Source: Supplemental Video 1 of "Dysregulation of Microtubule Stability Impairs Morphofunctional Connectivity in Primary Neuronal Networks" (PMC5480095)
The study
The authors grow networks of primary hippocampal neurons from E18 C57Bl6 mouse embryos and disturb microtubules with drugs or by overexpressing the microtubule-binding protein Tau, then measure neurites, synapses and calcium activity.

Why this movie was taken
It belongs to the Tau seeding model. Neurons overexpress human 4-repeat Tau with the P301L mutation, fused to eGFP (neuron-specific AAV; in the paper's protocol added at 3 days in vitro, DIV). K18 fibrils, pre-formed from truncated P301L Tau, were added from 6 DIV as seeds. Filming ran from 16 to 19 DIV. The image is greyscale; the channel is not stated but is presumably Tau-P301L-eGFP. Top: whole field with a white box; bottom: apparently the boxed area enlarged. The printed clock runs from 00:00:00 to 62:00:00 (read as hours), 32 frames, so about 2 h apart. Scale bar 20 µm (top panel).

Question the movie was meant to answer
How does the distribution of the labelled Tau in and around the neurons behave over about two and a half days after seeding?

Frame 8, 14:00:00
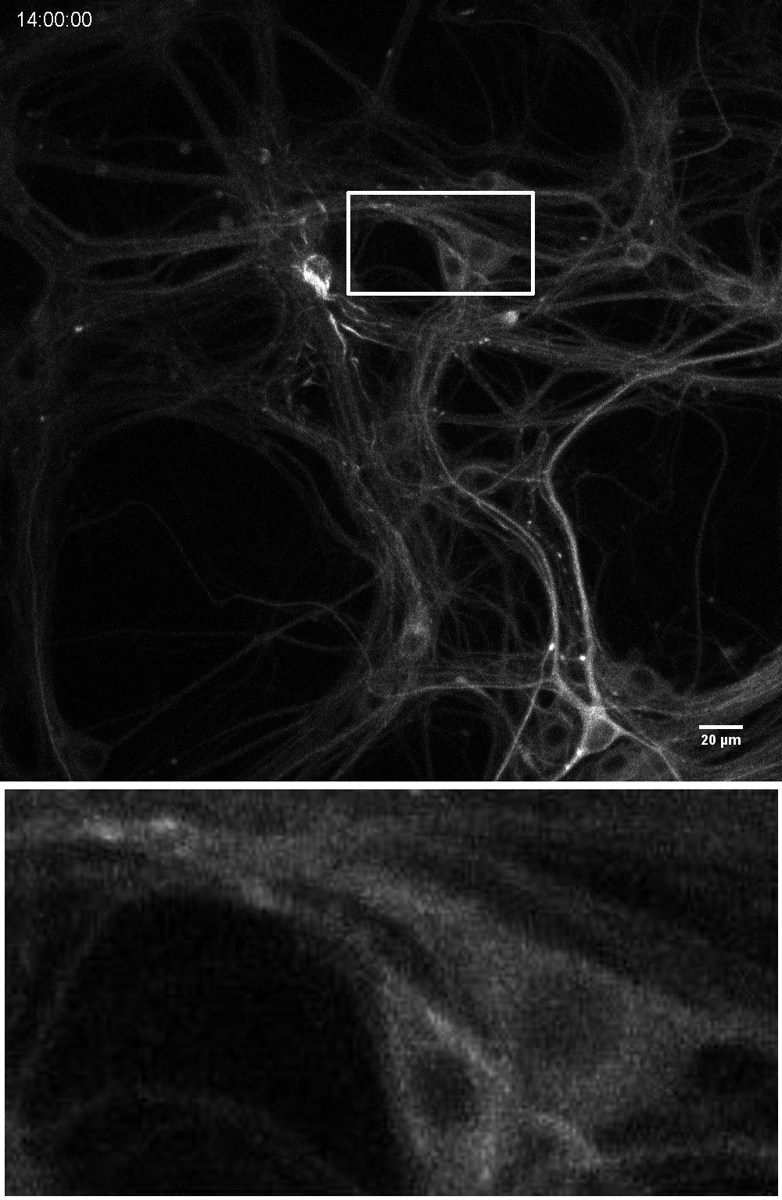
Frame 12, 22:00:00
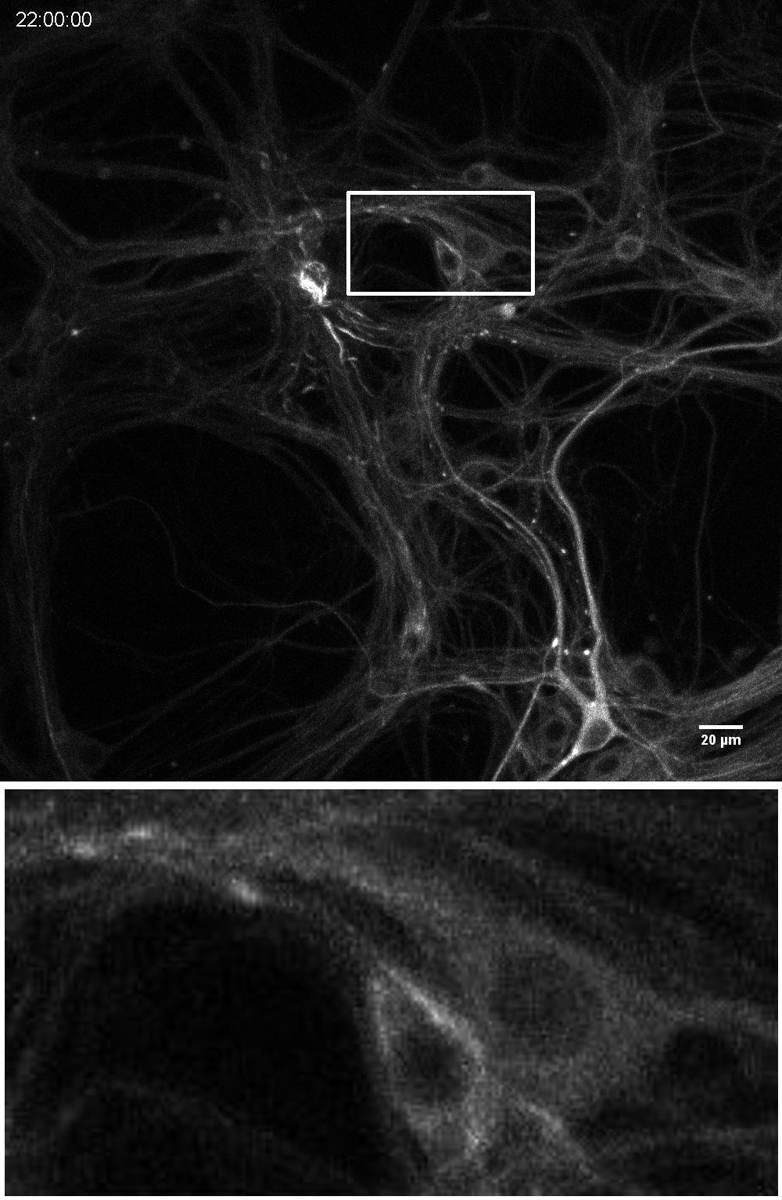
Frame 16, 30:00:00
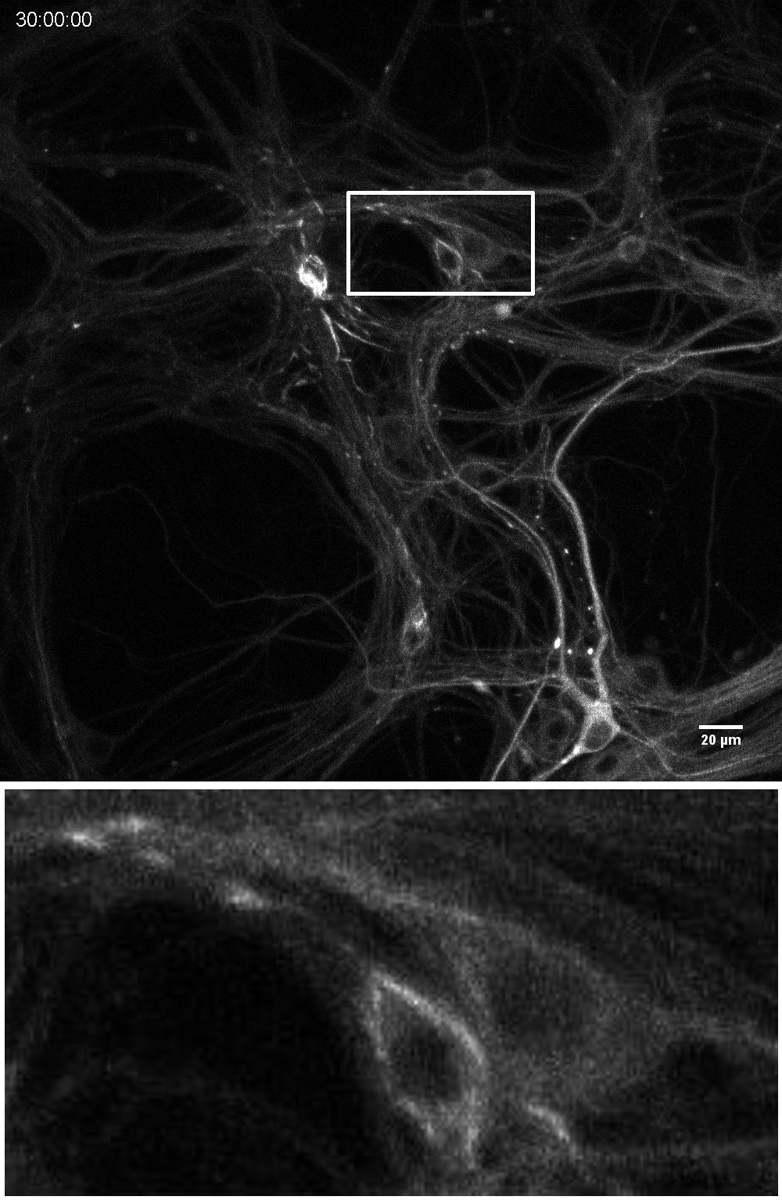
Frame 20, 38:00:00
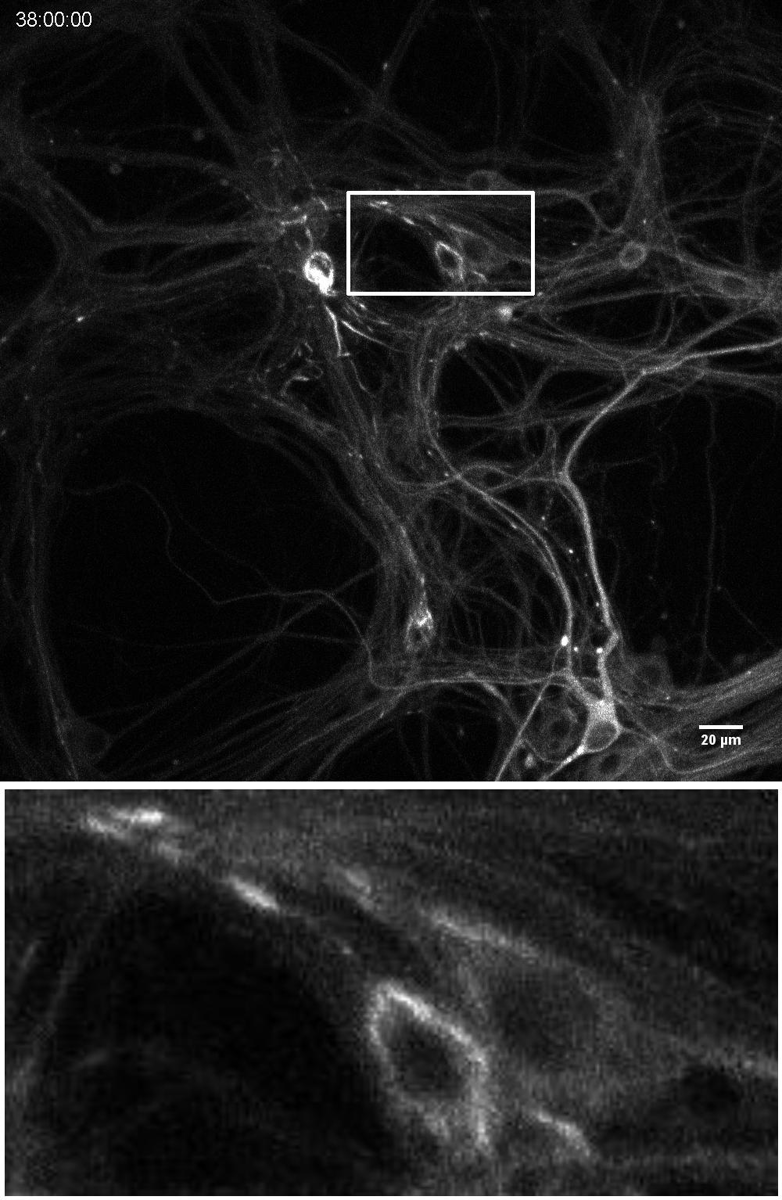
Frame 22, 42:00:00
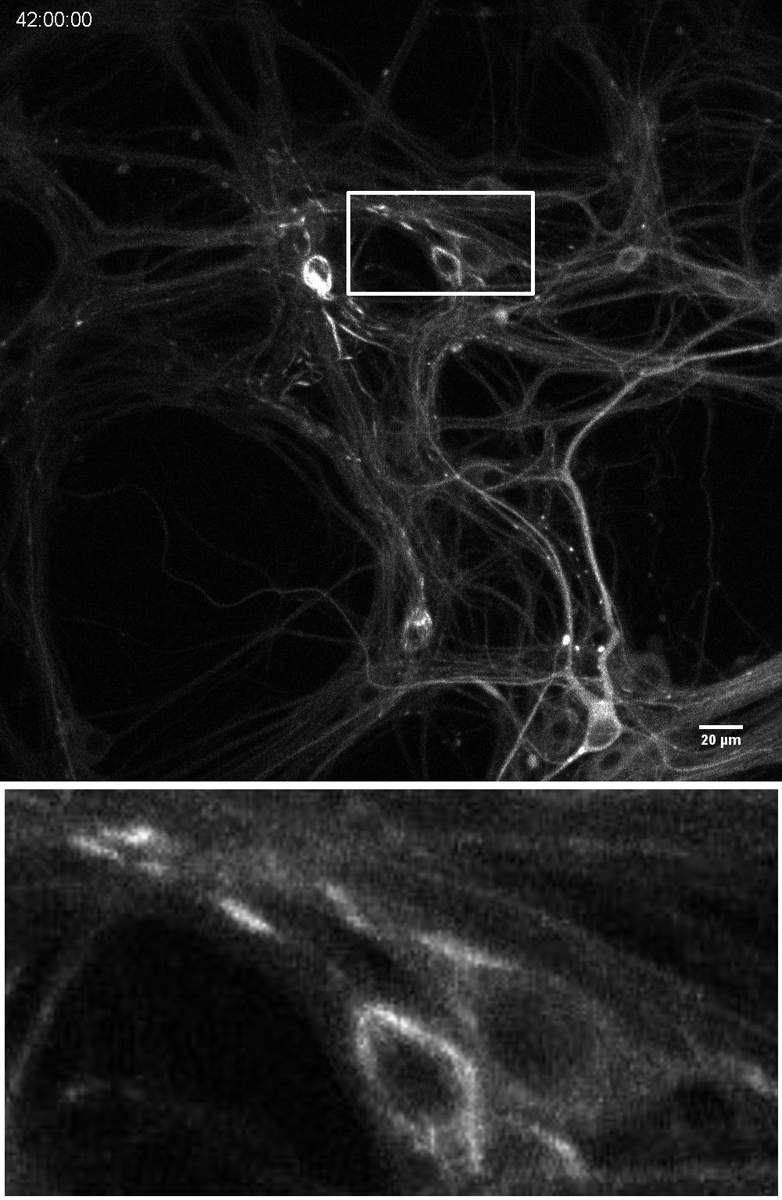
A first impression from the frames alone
Perinuclear Tau assembles in an ordered way: one flank, then the apex, then a second arm, then a closed ring. Seen: Tau first gathers as a streak on the flank facing the larger neighbour (10-14 h). It reaches the apex by about 18 h, a second and dimmer arm runs down the opposite side by 20-22 h, the rim is nearly closed by 30 h, and it rounds into a ring by 54 h. The nucleus stays dark. The older flank stays brighter for most of the movie. Inference: this looks like one assembly front moving around the nucleus rather than many nuclei coalescing. Fibrils could bend around the nucleus, or Tau could decorate an existing microtubule or intermediate-filament cage. The birth sequence of a perinuclear tangle is rarely followed in one living cell.

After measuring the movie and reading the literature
Tau ring around a nucleus forms in patches
In one living mouse neuron, clumping Tau built a nearly complete ring around the nucleus over about two days, and the bright parts appeared as several patches that later joined rather than clearly as one front sweeping round.

First, the limits. The tests that would settle this (depth stacks, FRAP, a cytoskeletal label) cannot be run on these files. The ring sequence is one cell, and my own gap test is only partly in favour of my reading.

The movie shows a neuron whose diffuse Tau becomes a bright rim around a dark nucleus. The first reader saw one assembly front moving from one flank, over the apex and down the other side. I tracked the nucleus and kept ridges brighter than noise in the first five frames.

The ordered start is real: a flank streak at 10-12 h, the apex by 18-20 h, a dimmer opposite arm at 20-22 h. The older side stays brighter, and steady neighbour cytosol rules out a simple gain change.

The single front is not supported. A patch at the lower-right corner appears at 14 h, before the second arm, and joins the flank at about 36-40 h. Along the brightest path between them at 14-18 h the signal dips to 76 between ends of 100 and 109, near its level before aggregation. Against me: the dip never reaches cytosol (46), the dip between apex and second arm is shallow, the patch drops out at the finer filter scale when frames are averaged, and wide-sector averages put the lower right later than the left. A dim continuous rim is therefore possible.

The ring is not fully closed: 290 degrees at 30 h and still in pieces at 62 h.

Of three neurons whose onset is in view, none shows a clean sweep and all three show two or more separate patches. The lower neuron has two growing side by side from 18 h; the larger neighbour gains a streak and later separate patches. A fourth was bright at frame 1. The only other video has no Tau.

Best explanation, inferred at about 60%: aggregates begin at several rim sites, lengthen and merge, perhaps on a scaffold already there. The cell also moved about 10 um and changed shape during the key period.

The paper reports that four neurons accumulated aggregates and shows pFTAA-positive, partly ring-like somata in Figure 5B; the supplementary table adds nothing on shape. Live perinuclear Tau rings are known in seeded HEK cells, and multiple independent inclusions in neurons. What is left is a descriptive record of a known kind.

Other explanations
1. One front moving round the nucleus (about 15%). For: flank, apex, left arm in order; shallow apex-left dip and a dim bridge everywhere. Against: lower-right patch early and brighter than the stretch between (109 against 76); other neurons patchy.
2. A cage already there (microtubules, intermediate filaments or cell cortex), decorated gradually and unevenly (about 40%; compatible with the main reading). For: early patches follow the kite-shaped soma outline, 10-11 um from the nucleus centre at the corner; dim continuous rim in the gaps. Against: patchy growth; no cytoskeletal label, so untested.
3. Geometry or focus: the nucleus moved about 10 um in the first 20 h and the soma changed from round to kite-shaped, just when the order is set (about 15% as main cause). Against: brightening continues at 26-38 h while the cell is nearly still.
4. Gain change or bleaching: under 5%. Flank rises about 2.4-fold; the larger neighbour's diffuse cytosol stays about 47-58.
5. The lower-right patch belongs to a neighbouring neurite (about 15-20%). Against: it becomes continuous with the flank by 36-40 h. The same doubt applies to the arc below the larger neighbour, which I did not count.

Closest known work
Nearest, PMC12934672 (opened): live seeded HEK293T Tau biosensor cells; cytoplasmic aggregates, then a perinuclear ring, then nuclear aggregates. Same: a Tau ring forming round a nucleus, live. Differs: non-neuronal, imaged over about 20 h, no order around the rim in passages read.
PMC13691994 (opened): seeded primary mouse neurons with AAV-Tau; multiple independent inclusions form and grow in cell bodies, live. Differs: brain-derived seeds, Dendra2 tag, no ring in passages read.
What is left as new: only a segment-by-segment description in one neuron.
Also opened: PMC8428099, Tau concentrates at the nuclear envelope in seeded reporter cells, fast FRAP recovery; PMC7882582, neuronal Tau inclusions form in 12-96 h in slices; PMC7614924, seeding begins near microtubules; PMC7721367 and PMC4448042, no ring sequence in passages read. Abstract only: PMC6335264, microtubules deform the nucleus in Tau-mutant neurons.

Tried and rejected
Angular maximum kymograph: mixes cytosol, neighbour and rim, so used for intensity only. Traced contour: cuts inside the apex early; its onsets (14 h flank, 22-30 h far flank, 42-44 h left arm, 46 h at 100-115 deg) would not show an early lower-right patch, because the trace misses that corner. Angular sector means for the lower right also pass 1.25x only at 32 h, later than the left (28 h), which goes against my order; they average a wide sector. Pieces along the panel border in a check are artefacts. Gap test: inconclusive for apex-left, failed for left to lower-left. A field at the right was not a fourth aggregating soma.

